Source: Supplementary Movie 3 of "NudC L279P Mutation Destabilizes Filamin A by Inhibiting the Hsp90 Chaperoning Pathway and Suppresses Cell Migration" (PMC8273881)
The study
The authors study NudC, a cochaperone of Hsp90, and its relation to the actin cross-linking protein filamin A and to cell migration in cultured mammalian cells. L279P is a point mutation in a conserved residue of human NudC, known from earlier work to impair its chaperone activity.

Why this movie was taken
It is one of three live-imaging movies of RPE-1 cells stably overexpressing GFP alone (Movie 1), GFP-NudC (Movie 2) or GFP-NudC-L279P (Movie 3, this one). Nothing printed in the frames names the construct; the identification rests on file number and caption. Single panel; green is the GFP-tagged mutant protein in individual, sparsely plated cells. Brightness differs between cells. Imaged on an LSM880 confocal microscope; the methods give 5 s intervals for 700 cycles. The printed clock (h:min:s) runs from 0:00:01 to 0:53:51, so the movie file shows only a subset of the recorded frames. A scale bar is at bottom right, but its value is not legible. Cells were tracked in Imaris for Euclidean distance and velocity.

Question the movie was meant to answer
How do individual cells expressing this mutant move over about an hour, compared with cells expressing GFP or GFP-NudC?

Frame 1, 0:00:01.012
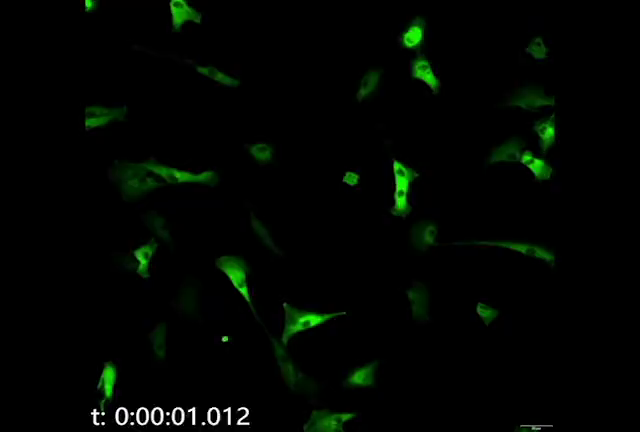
These RPE-1 epithelial cells are plated sparsely enough that most must crawl on their own rather than as a sheet. A crawling cell pushes out a lamellipodium by polymerising actin, grips the substrate through adhesions, and uses actomyosin contraction to pull its body and rear forward. Filamin A cross-links actin filaments and ties them to adhesion receptors, so its supply should affect both protrusion and traction. NudC assists Hsp90 in folding and stabilising client proteins, and the study asks whether filamin A depends on it. Here the cells overexpress GFP-NudC-L279P, presumably on top of their own NudC, so the test is whether extra NudC with impaired chaperone activity changes movement as wild-type NudC might.

The mutant protein fills the cytoplasm and is lower in the nuclei, which appear as dark ovals; its level varies widely from cell to cell. Most cells are attached and spread, and many are already polarised: one in the lower half has a broad end and a long, tapering tail, and another near the right edge trails an even longer process. These shapes suggest migration or incomplete rear release, but one frame cannot show direction or speed. The bright elongated cell with two nuclei may be binucleate or two closely apposed cells.

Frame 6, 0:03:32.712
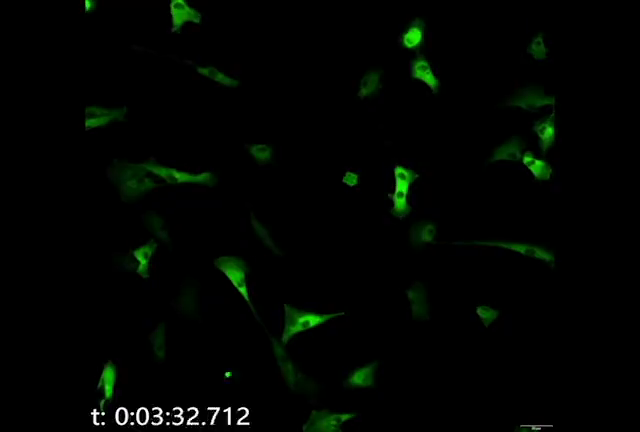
Most cells stay anchored over these three and a half minutes; what changes is mainly their edges, as expected when protrusion and adhesion turnover precede movement of the whole cell. The clearest event is in the bright cell, or pair, with two nuclei: its upper end shortens toward the nearer nucleus, mostly in the second half of the interval, while its lower end holds and a small protrusion appears on its side. Adhesions at that upper end probably gave way under actomyosin tension, so this is a local retraction and not yet net migration.

The long-tailed cell's broad front does not measurably advance and its tail remains extended, so its polarised shape is not yet matched by movement. The tiny, compact bright body travels much farther than any spread cell without spreading itself, so it is probably a loose cell or fragment carried by the medium, and says nothing about crawling. The interval is too short to judge the mutant's effect.

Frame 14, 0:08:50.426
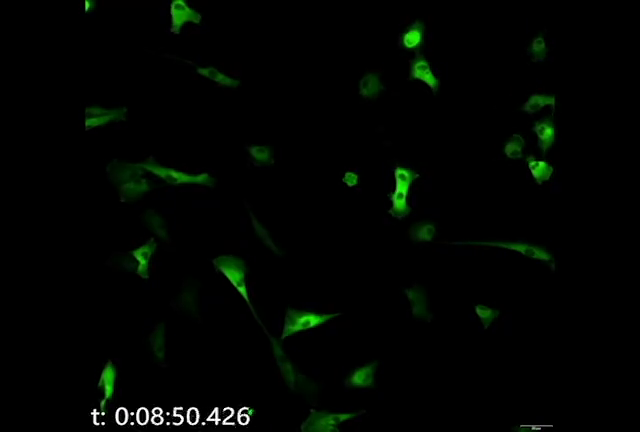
Several cells are now letting go of extended edges, most clearly in the cluster at the right. The dim cell there draws in its tapered end, gradually at first, and becomes a compact oval with a thin, curved margin on its upper side. The bright lowest cell, which it touched or overlapped, pulls in the rounded lobe on its upper side mostly between about four and a half and six minutes, and a gap opens between the two; contraction of either body could have parted them. The spread cell above holds its long extension until about seven minutes, then loses most of it within roughly one minute. Such a sudden collapse suggests adhesions failing under stored actomyosin tension. The dim cell and this spread cell look brighter afterwards, probably because the same cytoplasm is packed into a thicker body rather than because more mutant protein was made.

The compacted cell's opposite side barely advances, so much of this is shortening, which may or may not be rear release. Elsewhere, the thin tail of the cell at upper left shortens and the triangular cell's tips draw in slightly, while the two-nuclei cell holds its shape. These cells can still detach and contract; whether the mutant alters how often they do needs the control movies.

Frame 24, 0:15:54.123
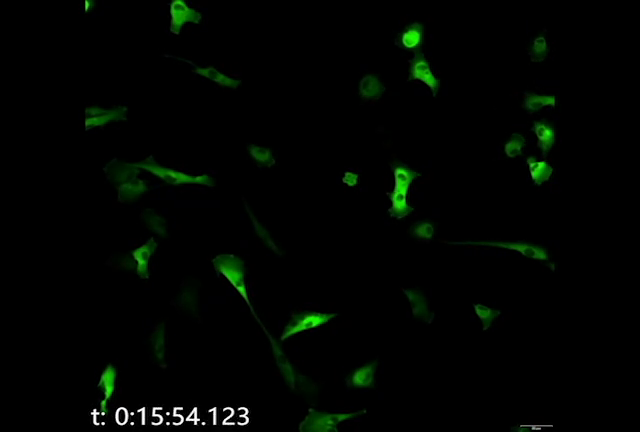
These cells keep remodelling individual edges while their bodies stay almost in place, so protrusion and retraction are not yet adding up to much travel. The triangular cell shows it best: between about ten and a half and twelve and a half minutes it loses most of the broad corner on its upper side and becomes a spindle, while its two pointed ends hold. Adhesions under that corner probably failed, letting actomyosin pull in the margin along the line between the remaining anchors. The nucleus hardly shifts, making this shape change rather than a step.

The two-nuclei cell, or pair, does the opposite: a faint, probably thin protrusion spreads from the upper end that retracted earlier, and its side tip lengthens slightly. That edge can therefore rebuild after collapse, even with excess mutant NudC. The long-tailed cell's broad end advances only slightly and its nucleus and tail stay nearly in place, so its shape still gives little evidence of crawling. The central dim spindle meanwhile extends its upper tip while its lower end holds, a protrusion not yet followed by its rear.

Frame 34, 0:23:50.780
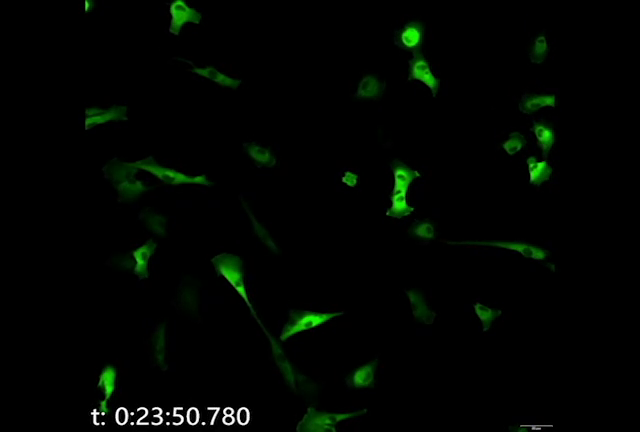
The cells are still exploring through their margins, with little travel. In the two-nuclei cell, or pair, the lower end flattens into a broader fan while small points on its flank withdraw and the side becomes a smoother concave arc. That is what contractility pulling a free edge between anchored ends would produce. The fan widens mostly sideways, and both nuclei stay nearly in place. Mutant NudC looks brighter along parts of the fan's rim and at the upper side tip late on; thicker ruffles would explain this without real enrichment. A dark cleft also appears beside the lower nucleus, perhaps a cell boundary or a vacuole, so one cell or two remains unresolved.

The compacted dim cell in the right-hand cluster broadens and reshapes its thin margin, and the cell at the edge above it extends its free end. At lower right, the dim cell left of the small triangular one keeps a thin, ruffled margin at its lower side that edges outward, and the central dim spindle lengthens further at its upper tip. Protrusion thus persists with excess mutant NudC, and these two cells have a possible leading edge; a step would need the rear to follow. The upper-left cell's thin tail keeps shortening without clear body advance.

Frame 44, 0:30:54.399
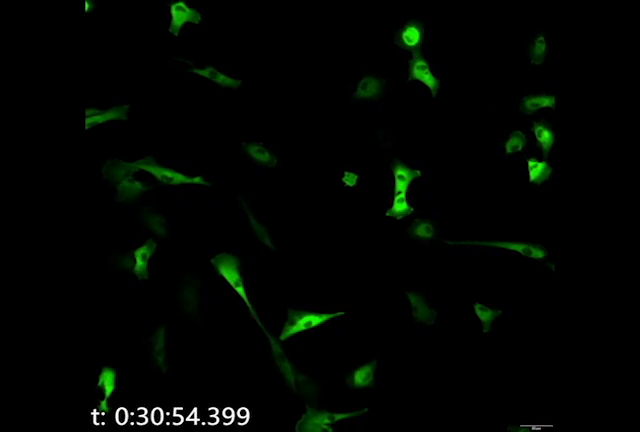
Contractile reshaping still dominates, and it now removes lobes rather than moving cell bodies. In the right-hand cluster, the bright lowest cell keeps a rounded lobe on its upper side until about 25 and a half minutes, then draws it in over the next few minutes, leaving a nearly straight edge between two corners. Local adhesion loss, followed by actomyosin tension between the remaining anchors, would explain this. The compacted dim cell beside it withdraws its pointed side and becomes an upright oval with a smooth margin, so its earlier broadening was temporary.

The two-nuclei cell, or pair, keeps its fan and side tip while the flank between them stays concave; the cleft persists but still does not settle whether this is one cell or two. The dim spindle near the centre shortens at its lower end and edges slightly forward at the other, perhaps a small step along its axis. Most nuclei barely shift, so displacement remains small, though attributing that to the mutant needs the control movies.

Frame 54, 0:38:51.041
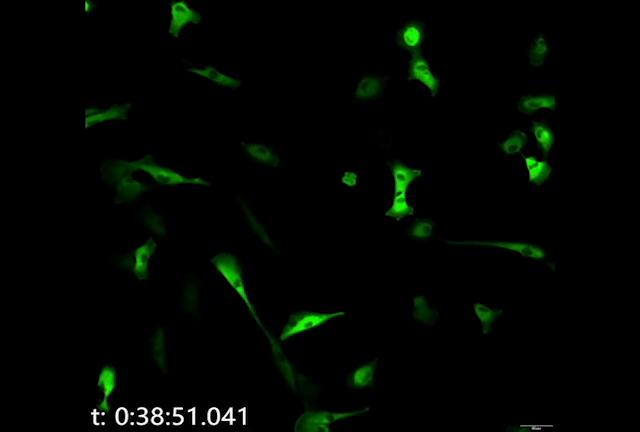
These cells can still collapse an edge quickly, and in one of them the collapse seems to complete a small step. The dim cell left of the small triangular one, at lower right, loses its pointed upper end within the first two minutes, then stays compact and blunt. Its lower margin had already spread away from that end over the preceding twenty minutes and now holds, so front protrusion followed by rear release is a better reading than recoil alone; rear adhesions probably gave way under actomyosin tension. The body's centre moves only a short way toward the held margin.

In the right-hand cluster, the dim oval cell re-extends the side it had withdrawn, facing away from its neighbours, while its nucleus shifts little. The bright lowest cell's upper lobe begins to swell out again and brightens. A thin thread now runs toward the dim cell from the upper corner of the bright one, perhaps a retraction fibre or a fine protrusion. The two-nuclei cell, or pair, grows a small point on its upper end, with its concave flank held.

The central dim spindle lengthens again at its lower end, yet its body keeps the forward position it had gained. The re-extension slows rear withdrawal without undoing the small step.

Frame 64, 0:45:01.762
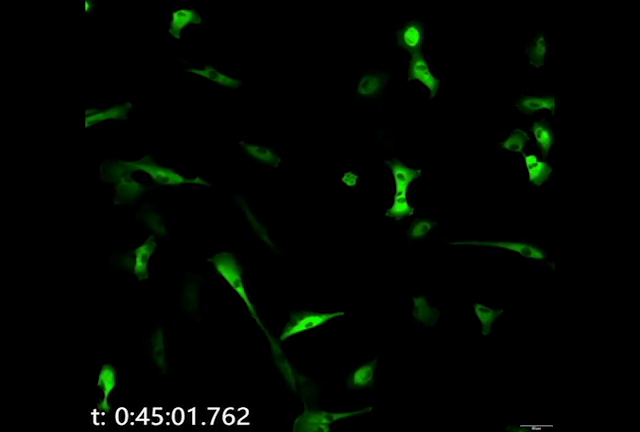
These cells keep swapping one edge for another, and the right-hand cluster shows protrusion clearly. The dim oval cell continues to widen the thin margin on its upper side, a little at a time, with its nucleus toward the opposite end. That suggests a lamellipodium and some sustained front-rear polarity, although its lower end still touches or nearly touches the bright cell, so it has not stepped away. The bright lowest cell's upper lobe swells into a prominent rounded bulge; a renewed protrusion, a bleb or a thickening body would all fit. The small dim cell below the two-nuclei cell, or pair, changes from rounded to an oval with a new point, its nucleus barely displaced.

The cell at upper left does the reverse, drawing in its upper end, mostly late, to leave a rounder margin. The faint distal part of the long tail near the right edge is also lost without matching body advance, so this is partial rear withdrawal. The central dim spindle does better: its upper tip advances and its lower end shortens slightly, carrying the body a short way along its axis. Excess mutant NudC thus still permits protrusion and release, and this cell links them into slow travel.

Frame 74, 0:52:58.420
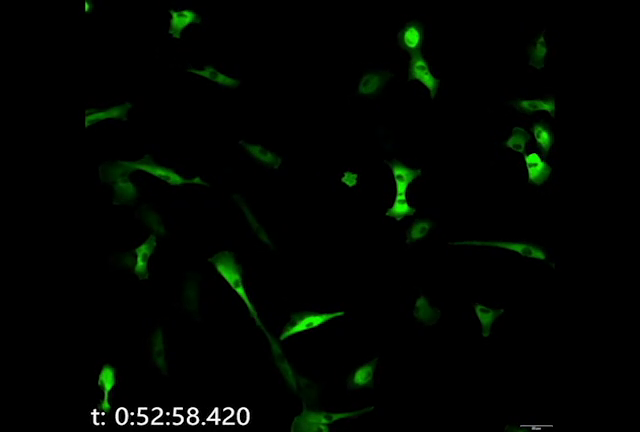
Edge turnover continues to the end, and most of these cells again redistribute their margins more than they travel. In the right-hand cluster, the dim oval cell keeps and slightly widens its broad, thin upper margin and draws in its pointed side, mostly late. Its nucleus barely shifts, so the polarity I suggested has persisted without becoming a clear step. The bright lowest cell's upper lobe enlarges and brightens further, and the cell at the edge above lengthens its free end into a thinner process.

The small dim cell below the two-nuclei cell, or pair, loses its recent point while its opposite end extends, so its axis of protrusion was not stable. At far left, the thin strand that joined the dim cell to the arched one beneath the arch is lost between about forty-eight and a half and fifty and a third minutes, and the dim cell's inner side withdraws without visible advance. A link under tension that finally gave way would explain this.

The two-nuclei and long-tailed cells largely hold their shapes, while the central dim spindle creeps a little farther along the same axis. Switching of protrusions and anchors that hold probably limit displacement in most cells. Whether L279P fails to promote migration, actively impairs it, or leaves it at baseline requires comparison with the GFP and GFP-NudC tracks.

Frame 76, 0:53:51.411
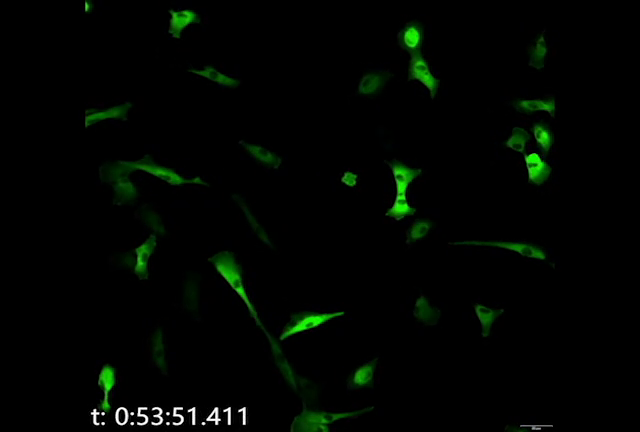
The spread cells are essentially holding their anchors over this last minute: the two-nuclei cell, or pair, keeps its fan and concave flank, the dim oval cell keeps its thin upper margin, and no nucleus shifts clearly. That is too short a time for a slow crawler to show net travel, so the pause says nothing new about the mutant.

The small, compact body beside the two-nuclei cell also keeps its place and its scalloped outline, with only minor changes at the rim. It is probably a poorly spread cell or fragment; these frames do not show the rapid bulging and withdrawal that would identify blebbing.

Over the whole movie, cells expressing L279P protrude, contract and release edges but mostly stay near where they began. The central dim spindle and the dim cell at lower right are exceptions that made small net steps. Whether this is slower than GFP or GFP-NudC cells remains a matter for the tracks.

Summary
Crawling needs actin-driven protrusion, adhesion and actomyosin contraction to be coordinated into a front that persists and a rear that lets go. NudC-L279P-expressing cells performed these separate activities but linked them into travel only occasionally. By 8:50 the dim cell in the right-hand cluster had compacted, the bright cell beside it had pulled in a lobe, and their upper neighbour had lost a long extension within about a minute, suggesting adhesions failing under tension. Between about 10:30 and 12:30 the triangular cell lost most of a corner and became a spindle between anchors that held. The two-nuclei cell, or pair, rebuilt a retracted end from about 16 minutes, then kept a fan and concave flank to the end. The dim oval cell widened its upper margin steadily from about six minutes on, with little nuclear movement after about 31 minutes. Two dim cells did make small steps: the one at lower right spread a lower margin and then released its rear by 32:40, moving about a third of a scale bar in all, and the central spindle crept about half a scale bar along its axis. By 53:51 most other nuclei lay near their starting places. Firm anchors and poor coupling of front to rear probably kept displacement low; adhesions, actin and filamin A were not labelled.

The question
The movie answers the descriptive part: over about 54 minutes most mutant-expressing cells changed shape repeatedly but travelled little. The 0:00:01 and 0:53:51 frames show this best, with the long-tailed, triangular and two-nuclei cells close to their starting positions; the central spindle and the lower-right dim cell moved farther. The frames at 8:50, 30:54 and 45:01 show that protrusion and retraction still occurred.

The comparison is not settled. In the companion GFP and GFP-NudC movies most cells also shift only a small fraction of a scale bar. Body-centre displacement had a median of about 0.14 scale bar here (26 cells), 0.19 for GFP (24) and 0.15 for GFP-NudC (14 separable cells), with broad overlap. There is one field of each, many GFP-NudC cells sit in groups, and shape change alone moves a body centre, so this neither shows nor excludes an effect. Low displacement could mean that the mutant does not promote migration, that it inhibits it, or that these cells are normally slow over an hour. Overall, the answer is partial.

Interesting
The bright lowest cell of the right-hand cluster loses its upper lobe by about 6 minutes, keeps a small bump that flattens by 30:54, then swells there again from about 35 minutes, most prominently at 53:51. Protrusion may be locally re-triggered, perhaps by neighbour contact; a bleb or thickening is also possible. I am confident it returns, unsure why. Actin and membrane markers, with isolated cells as controls, would test this.

The long-tailed cell's tail reaches a dim elongated cell and stays extended throughout. A cell-cell attachment might pin its rear, though they may only overlap; confidence is low. Cadherin and adhesion imaging, or laser-cutting the tail, would distinguish these.

Most nuclei are dark here and in the GFP-NudC movie but not in the GFP-only movie, so the exclusion probably belongs to NudC rather than to GFP, and this mutant keeps it. One cell near the top nevertheless has a bright, rounded centre. The mutant could be nuclear there, or a thick cell body could hide the nucleus; confidence is low to moderate. A DNA dye and z-stacks would settle it.

